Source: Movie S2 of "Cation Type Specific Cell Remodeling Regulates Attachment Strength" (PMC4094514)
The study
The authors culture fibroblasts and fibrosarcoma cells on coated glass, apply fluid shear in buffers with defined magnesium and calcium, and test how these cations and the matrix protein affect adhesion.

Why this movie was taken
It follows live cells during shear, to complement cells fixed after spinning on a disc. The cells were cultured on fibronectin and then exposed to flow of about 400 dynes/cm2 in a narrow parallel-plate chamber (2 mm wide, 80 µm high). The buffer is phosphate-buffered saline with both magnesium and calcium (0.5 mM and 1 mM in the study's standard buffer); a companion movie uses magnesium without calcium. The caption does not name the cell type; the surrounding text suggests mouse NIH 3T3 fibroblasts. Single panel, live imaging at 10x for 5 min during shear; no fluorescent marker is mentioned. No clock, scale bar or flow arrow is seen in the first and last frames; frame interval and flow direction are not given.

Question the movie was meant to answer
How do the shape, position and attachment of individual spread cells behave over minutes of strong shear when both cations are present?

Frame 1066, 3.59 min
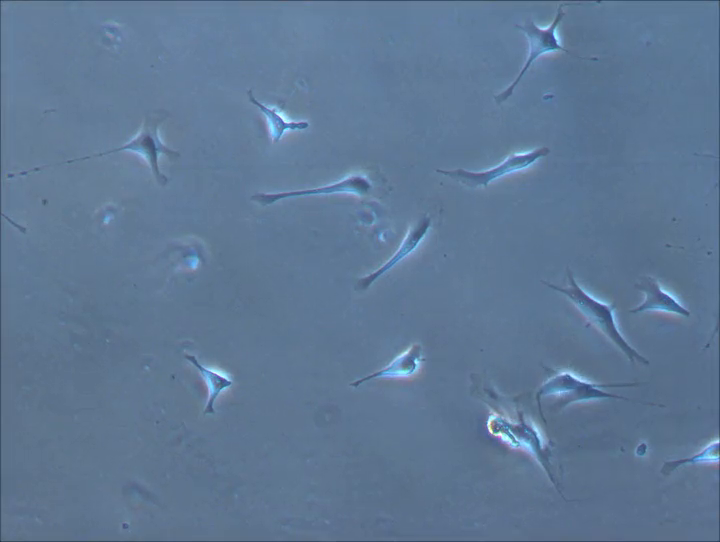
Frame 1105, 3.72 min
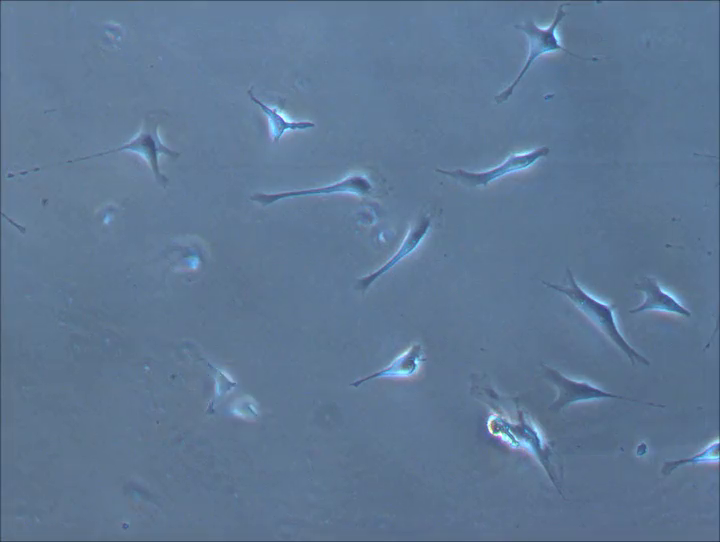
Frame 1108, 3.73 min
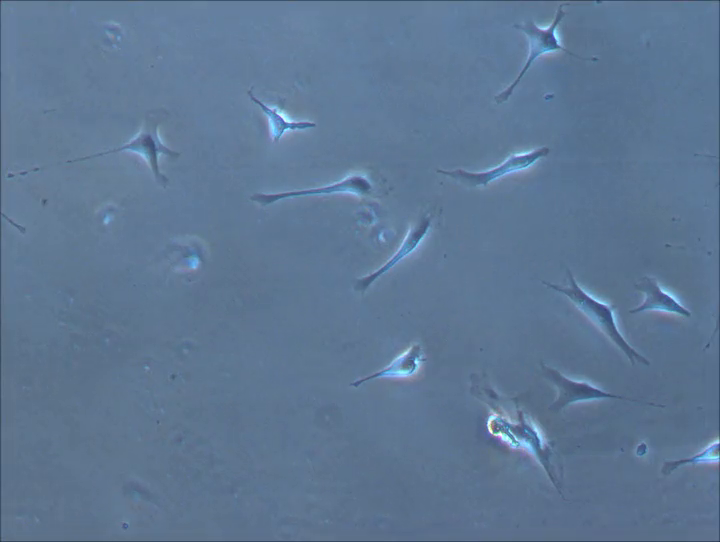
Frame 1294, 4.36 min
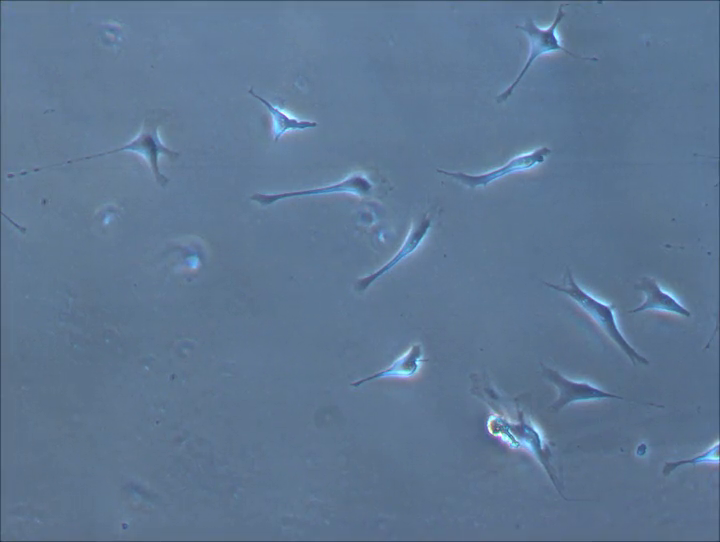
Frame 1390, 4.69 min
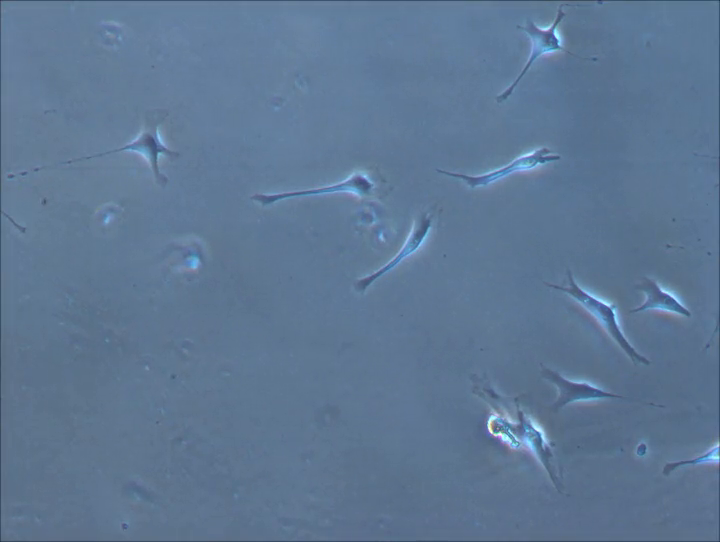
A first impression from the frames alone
The cell that resisted slimming may have been sheltered by its upstream neighbour. Seen: this triangular cell keeps nearly all its spread area while most others slim. The long cell lies directly upstream of it, close to or touching its broad side, until it is lost at about 3.60 min. In the later frames the triangular cell's upstream edge looks more deeply concave and its two upstream corners thinner. Established: a body near a wall reduces shear in its near wake, and cell contacts can share load. Inference: shielding or contact could explain why this cell was the exception, with slimming beginning once it was exposed. Part of the apparent new concavity may simply be the edge being unmasked when the neighbour left.

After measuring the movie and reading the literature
Triangular cell was slimming before its neighbour left
One triangular cell under strong flow shrinks less than four others measured, but it began narrowing faster about a minute before the cell upstream of it was torn away, and its rate hardly changed when that cell left.

What the claim needs came out against it or cannot be run. The slope change at 3.60 min was tested and failed; comparing many sheltered and isolated cells, or removing a neighbour, is impossible here. All of this is one cell, one loss event and four comparison cells in one movie.

Fibroblasts on fibronectin under about 400 dynes/cm2 peel from their upstream edge. One triangular cell seemed to resist, and the first reader proposed that a long cell just upstream sheltered it.

The setting is real. The long cell lies against the triangle's concave upstream side and is torn off between frames 1063 and 1069, streaming downstream over it. The triangle slims least of the five cells that segmented well: it retains 0.72-0.79 of its dark area, the others 0.42-0.55, at the three lower thresholds. But it does not keep nearly all its area: between tracked edges it falls from 626 to 478 px2.

Narrowing accelerates at 2.50 min (95% 2.35-2.70), about a minute before the neighbour leaves. Its slope is -40 px2/min in the minute before the loss and -44 in the minute after. Of five strips across the cell, none bends at 3.6 min. The finding's own refutation test is met. Against my reading, some edges do quicken after the loss, such as x=556 and the apex, so a small added effect remains possible.

The 'new' concavity is mostly unmasking: the same edge is present in frame 7 and moves 1.6 px in five minutes.

Cell B is a looser second case. Its edge speeds up at about 0.9 min, before its neighbour leaves at 1.44, then goes from 3.9 to 4.5 and 4.2 px/min around the loss; all nine rows are somewhat faster afterwards. Movie S1 gave no clean pair in the frames sampled.

The best explanation is ordinary variation in when peeling sets in. The source paper reports it for these movies, onset ranging from immediate to none for unclear reasons, and shows the concave upstream edges. Why this cell was late is untested.

A weaker idea survives: protection fading as the upstream cell shifts. Yet that cell narrowed mainly in the first minute and changed little until 2.4 min. Papers on cell pairs and packed cells show neighbours alter local shear; I found none on neighbour-delayed peeling.

Dark area depends on threshold, and two settings favour the finding; the verdict rests on edge tracks.

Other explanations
1. Shelter or contact ending sharply at 3.6 min (the finding). For: least slimmed of 5, closest neighbour, modest quickening of some edges. Against: main acceleration 1.1 min early, area slope -40 v -44, 0 of 5 strips hinge there. About 0.07.
2. Graded shelter that fades as the neighbour thins and shifts. For: both the triangle and cell B accelerate before the loss; the neighbour's left edge at y=380 moves 528 to 532-533 between 2.4 and 3.4 min. Against: most of its narrowing at y=350-370 was in the first minute, with little change from 1 to 2.4 min, and at y=390, opposite the concavity, width stays 5 px. About 0.15.
3. Artefact of halo growth and darkening. It makes dark-area magnitudes and hinges unreliable, but edge tracks and kymographs show real movement. About 0.05 as sole cause.
4. Chamber-wide flow change at 2.5 min. Against: bar2 slows then and bar1's 11 columns hinge anywhere from 1.25 to 4.45 min. About 0.03.
Separate sub-claim: the later concavity is mostly an unmasked edge, about 0.9.

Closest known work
Nearest: PMC4094514 (source, opened): same peeling from the upstream edge and unexplained variation in onset. Nothing of the supported part is new; only single-cell timing relative to a neighbour's loss is added (n=1).
PMC3281875 (passages opened): micro-PIV and CFD of neutrophil-tumour-cell pairs; relative position alters local shear, and drag is said to fall in contact. Same physical idea; rounded cells at low shear, no peeling.
PMC8660233 (passages opened): simulated shear on packed cells depends on spacing; no detachment.
PMC6857480 (passages opened): review of peel-off and lift-off; no neighbour shelter in the passages read.
Searches 16, 17, 23, 24, 25, 32: no paper found on an upstream spread cell delaying peeling of the one behind; other hits read only as abstracts.

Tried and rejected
First survivor boxes were misplaced (I overlooked the thumbnail title offset); a check's survivor numbers are discarded, its triangle edge tracks kept. Dark-area courses depend on threshold and border rule: cell 'right' loses 4.8 %/min early in a check but 11-15 in a check, so I do not use it as an unsheltered twin. Dark-area hinges for the triangle run from 0.75 to 4.55 min and are not used; at -8 its slope goes +1.6 to -9.5 %/min across the loss, at -10 +7.9 to -3.0 with a hinge at 3.60. Those last results favour the finding; I discount them because the interior darkens as the cell narrows and the edge tracks do not show it. Small triangle, cell A and upper-right cell segmented poorly. My first statement that cell B shows no break rested on looking at a kymograph; a check's gradient tracker was jumpy (3 of 5 rows up, 2 down), a check crashed after one implausible row (0.87 to 5.14 px/min), and a check's halo-centroid tracker replaces it: a small rise, with the main hinge earlier. B's dark area fell 506 to 462 px around the loss, but its box held fragments by the lost neighbour.

